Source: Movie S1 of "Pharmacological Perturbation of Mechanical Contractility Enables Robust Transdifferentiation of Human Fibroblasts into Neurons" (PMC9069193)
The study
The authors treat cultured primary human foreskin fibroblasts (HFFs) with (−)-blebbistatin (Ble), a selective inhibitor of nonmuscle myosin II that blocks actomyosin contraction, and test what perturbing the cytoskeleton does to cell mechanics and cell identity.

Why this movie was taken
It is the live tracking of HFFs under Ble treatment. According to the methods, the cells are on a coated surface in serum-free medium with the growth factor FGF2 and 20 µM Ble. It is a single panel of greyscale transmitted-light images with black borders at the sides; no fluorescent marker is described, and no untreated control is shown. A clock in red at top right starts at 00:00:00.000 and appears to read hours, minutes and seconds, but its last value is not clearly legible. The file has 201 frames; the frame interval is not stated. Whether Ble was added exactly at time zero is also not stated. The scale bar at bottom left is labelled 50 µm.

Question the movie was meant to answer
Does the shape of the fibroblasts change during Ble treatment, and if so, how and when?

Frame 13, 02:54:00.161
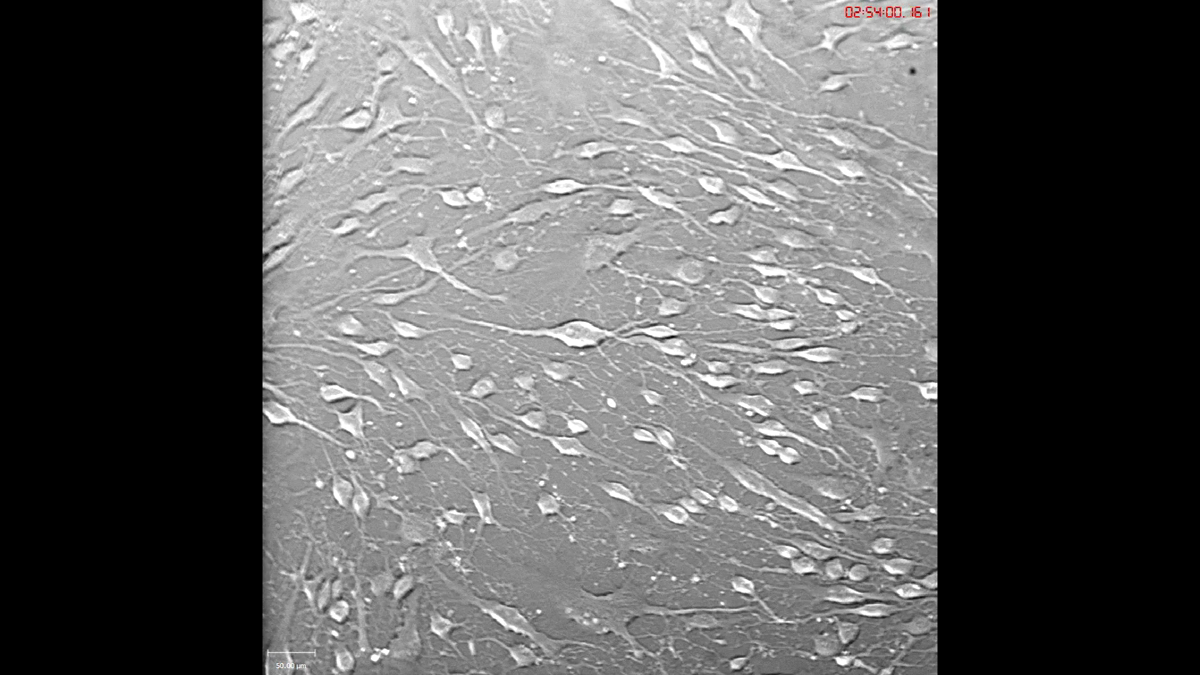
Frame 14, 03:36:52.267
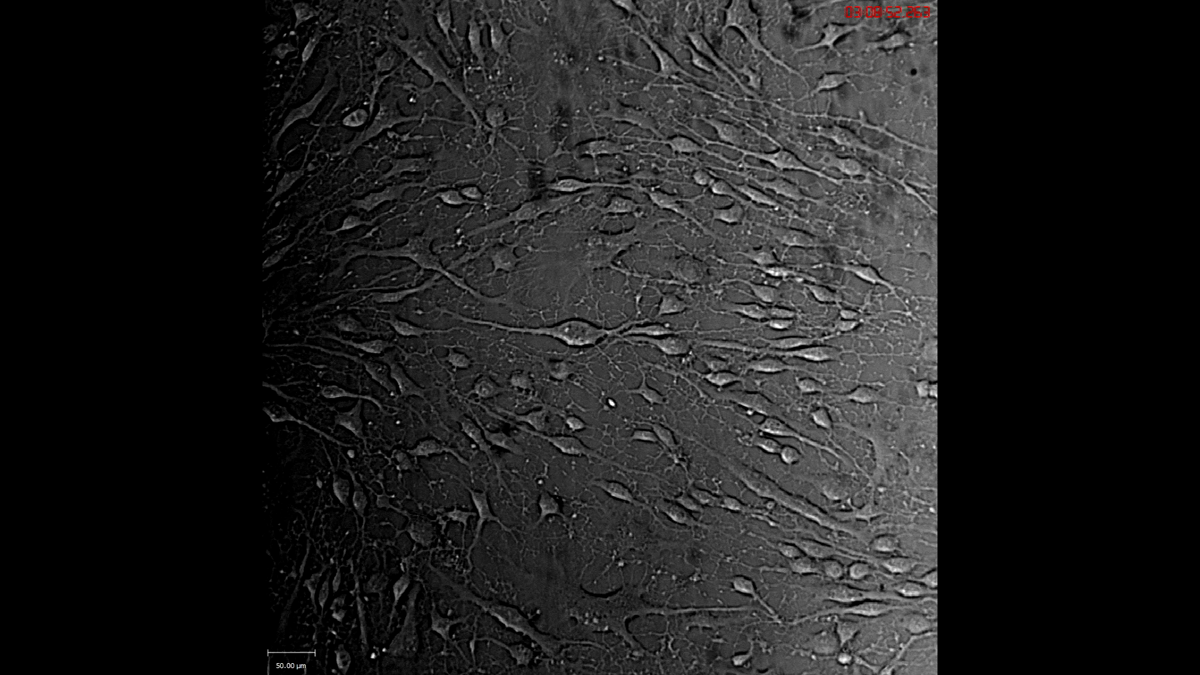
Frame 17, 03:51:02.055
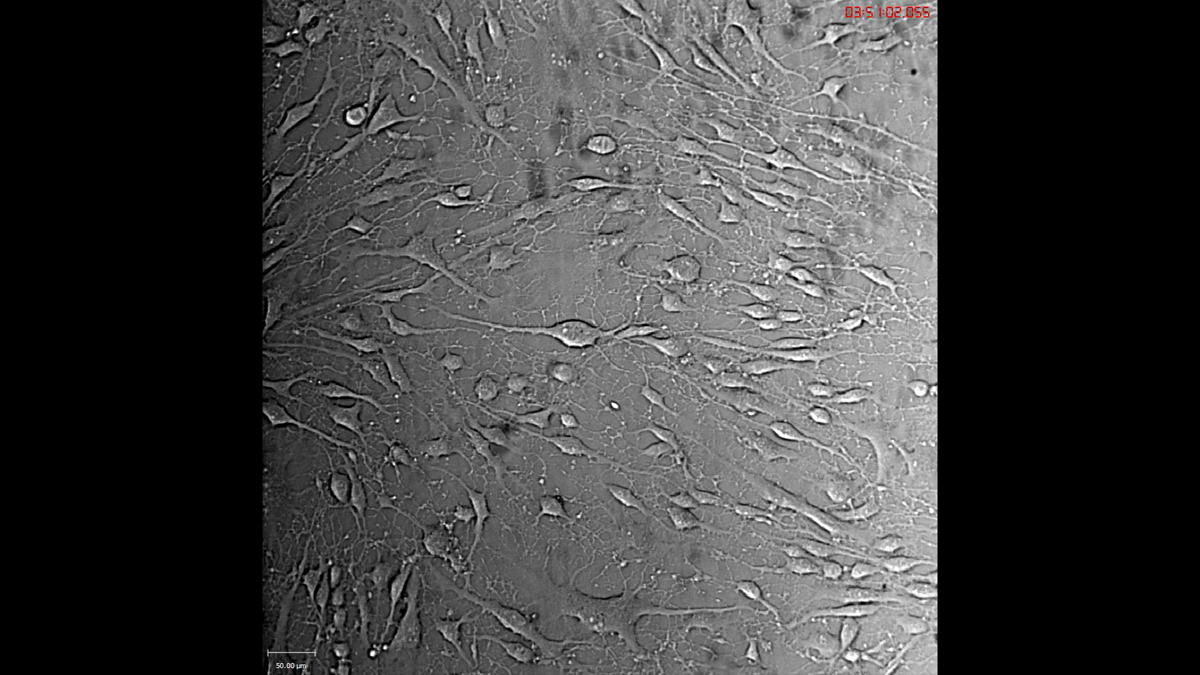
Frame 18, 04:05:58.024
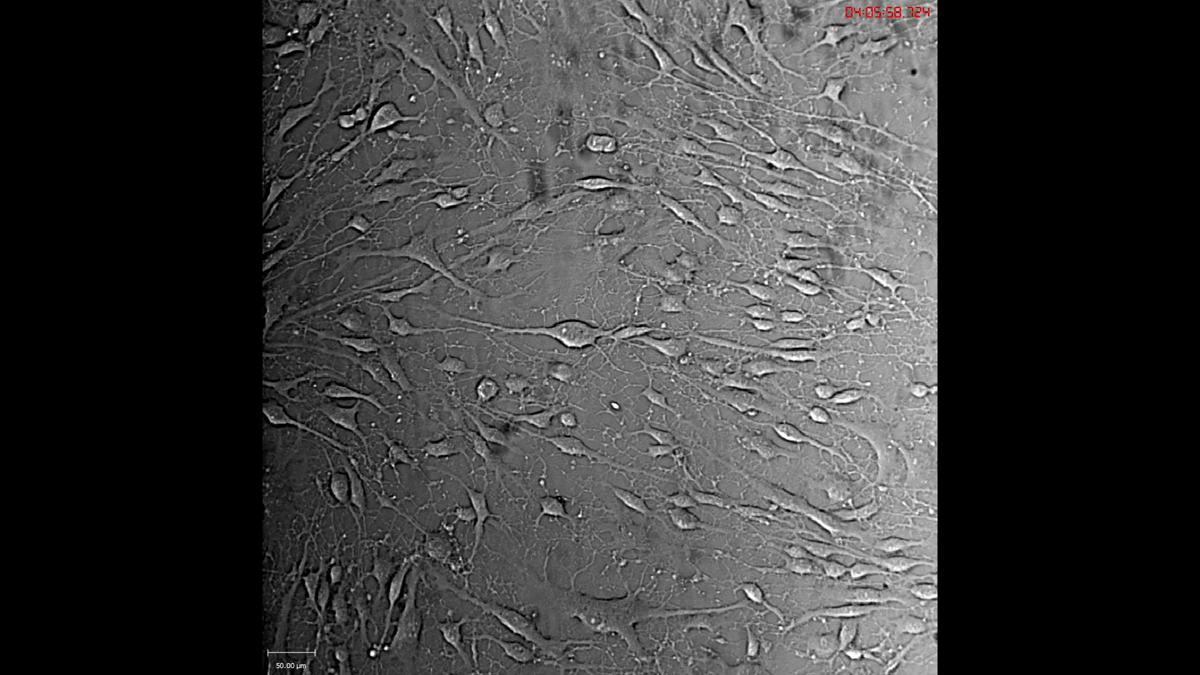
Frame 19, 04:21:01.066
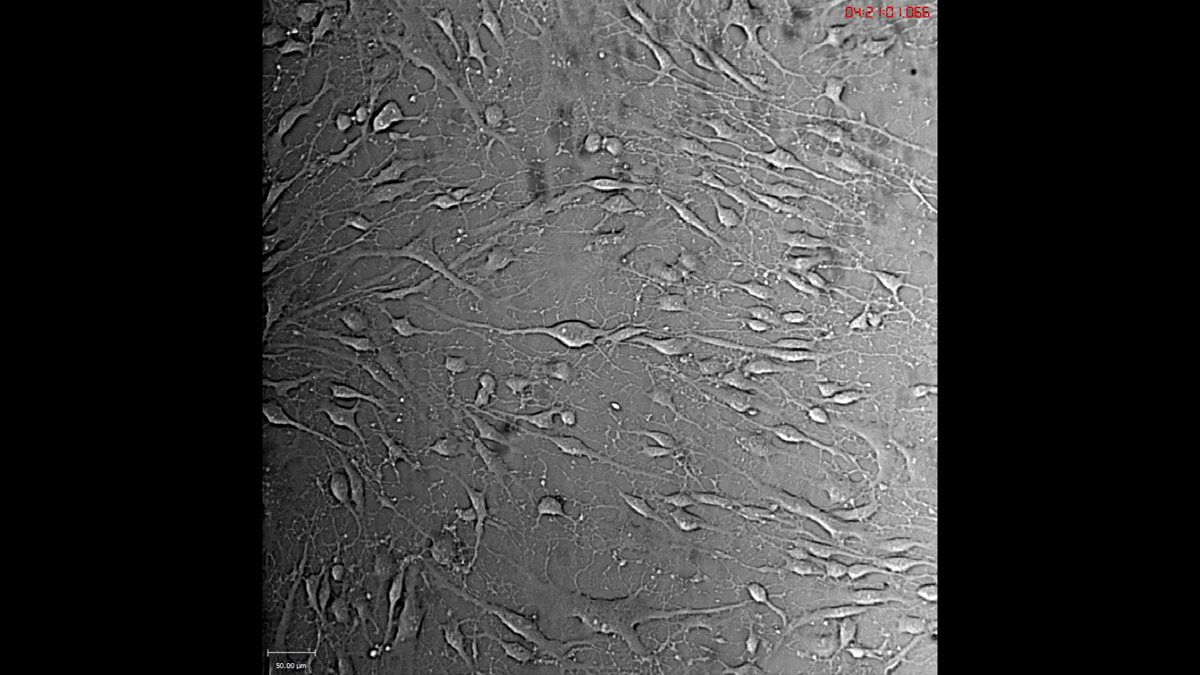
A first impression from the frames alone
Furrows ingress deeply, daughters part, then most pairs rejoin into one cell. Seen: cells round up, cleave and form two round bodies (the upper-centre pair is about 23 µm apart at clock 04:21), then most return to one outline within hours. One pair formed near 08:00 moves apart. Known: myosin II normally drives and stabilises the furrow, and blebbistatin yields binucleate human cells. Inference: the dose permits ingression, or traction and spindle elongation replace contraction, but the bridge is not held until abscission. A cell identity assay on this culture could then contain many tetraploid cells, a confounder the background does not mention.

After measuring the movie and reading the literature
Dividing cells split, then merge back together
In one movie of fibroblasts kept in a drug that blocks the cell's contractile motor, 14 of 17 dividing cells that had pinched into two round daughters went back to a single outline within about one to three hours; whether each then held two nuclei was not visible.

What could not be tested comes first. Nothing labels nuclei or membranes, there is no untreated control, and the paper has no other movie. So binucleation, abscission and blebbistatin as the cause are inferred.

Blebbistatin blocks nonmuscle myosin II, the motor that normally tightens the cleavage furrow. One might expect treated cells not to furrow. Here most dividing cells do, and the failure comes later. Within the first hour the stretched fibroblasts lose their shape, consistent with an active drug. From about 2 h scattered cells round up, several with a clear metaphase plate, and cleave into two bodies joined by a thin bridge.

A census of frames 10-64 found 21 divisions. Fourteen of 17 fully cleaved pairs returned to one outline; three stayed apart (K, B2, S3). Three more divisions made only a shallow or one-sided furrow, and one left the field. Without three crowded cases the count is 11 of 14. The first reader's observation is confirmed for this field.

Measurement covers three pairs. In A the centres reach 32 µm apart, the neck falls below a fifth of body width, then widens fully by frame 25. In D it widens only to 0.47-0.84. In J the daughters reach 36 µm apart, but the width measure stayed at zero and does not show the merger that the eye sees at frames 44-47.

The best explanation is regression of an unfinished bridge, leaving a presumably binucleate cell (0.82). Overlap of separate sisters is the main rival (0.12). A disturbance at frames 13-14 is not the trigger of all failures, since G, H and F furrowed before it. Residual myosin or traction could drive ingression; the movie does not decide.

The source paper's searched text does not mention the event, and its methods as read count marker-positive cells per DAPI-stained cells. Figures 1, 3 and S1 do not address it; Figures 2, 4 and S2-S10 were not opened.

The kind of event is known: blebbistatin makes about 30% of synchronised human dermal fibroblasts binucleate, and these arrest in G1 (PMC554097). Its nine filmed cells showed no observable cytokinesis, so what is left as new is the deep cleavage and reversal, perhaps a matter of dose, potency or adhesion.

For the fate claim the possible confounder is modest: 17 failures are about 8-25% of cells, depending on counting threshold, against over 90% marker-positive cells at day 7. Labelled chromatin and membrane with an untreated control would settle it.

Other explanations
1. Daughters completed abscission and merely overlap or crawl together (0.12 as the general account). For: crowded field, no membrane label, possible for B, F2, G, and J was not confirmed by the metric. Against: non-sister neighbours touch for hours without losing their boundary (x615,y310, f14-45); the neck itself widens in A; 11 of 14 still rejoin without the crowded cases.
2. True re-fusion of completed daughters (0.02). No evidence for it.
3. Failure caused mainly by phototoxicity, medium change or stress rather than myosin inhibition (0.05 as main cause, about 0.2 as contributor; overlaps with the best explanation, because the outcome would be the same regression). For: no control; disturbance and focus/brightness jump at f13-14, and F2 and R straddle it. Against: G (f11), F and H (f12) furrowed before it, and failures continue to f64.
4. Display or splice artefact (<0.01): many independent sites, frame-to-frame continuity.
5. Inactive drug and normal cytokinesis: disfavoured by 17 of 20 ending as one outline and by the shape change in the first hour.

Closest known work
PMC554097 (opened), the nearest: primary human dermal fibroblasts, synchronised, 12.5-50 µM blebbistatin; about 30% binucleate, which then arrest in a p53/p21-dependent, senescent-like G1, with treatment damage the likely cause. Same: drug, cell class, dose range, failed division. Differs: its time-lapse at 25 µM (n=9) showed no observable cytokinesis. Left as new: only the route, deep cleavage followed by rejoining in 14 of 17 pairs, in unsynchronised, adherent, FGF2-fed cells in a fate-conversion protocol.
PMC3343096 (opened in part): model in which adhesion and protrusion start ingression without myosin II; cites Kanada 2005 on adhesion-dependent furrowing in mammalian cells (not opened). No fibroblast blebbistatin regression in the passages read.
PMC13147676 (abstract in search only): spontaneously binucleate mouse fibroblasts resist iPSC reprogramming.
PMC4505553 (abstract only): fibroblast cytokinesis failure in phosphovimentin-deficient mice.
Original blebbistatin cytokinesis papers were not found in the searches made; late furrow regression may well be described there.

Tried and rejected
Pair at x615,y310 dropped: already two cells before f14, no rounding or plate. N (x390,y190) and O (x495,y595) looked round but did not clearly divide. Strip-width metric: worked for A, partial for D, failed for J, not run on K. Binucleation could not be read inside merged cells. Frames 1-9 gave no usable control divisions. Frames 68-96 sampled every 4th frame in three of four quadrants, so no rate is claimed; after 96 not surveyed, apart from site S3 to f103. Blob count depends strongly on threshold (68-217), so the fraction of cells affected is only a range.

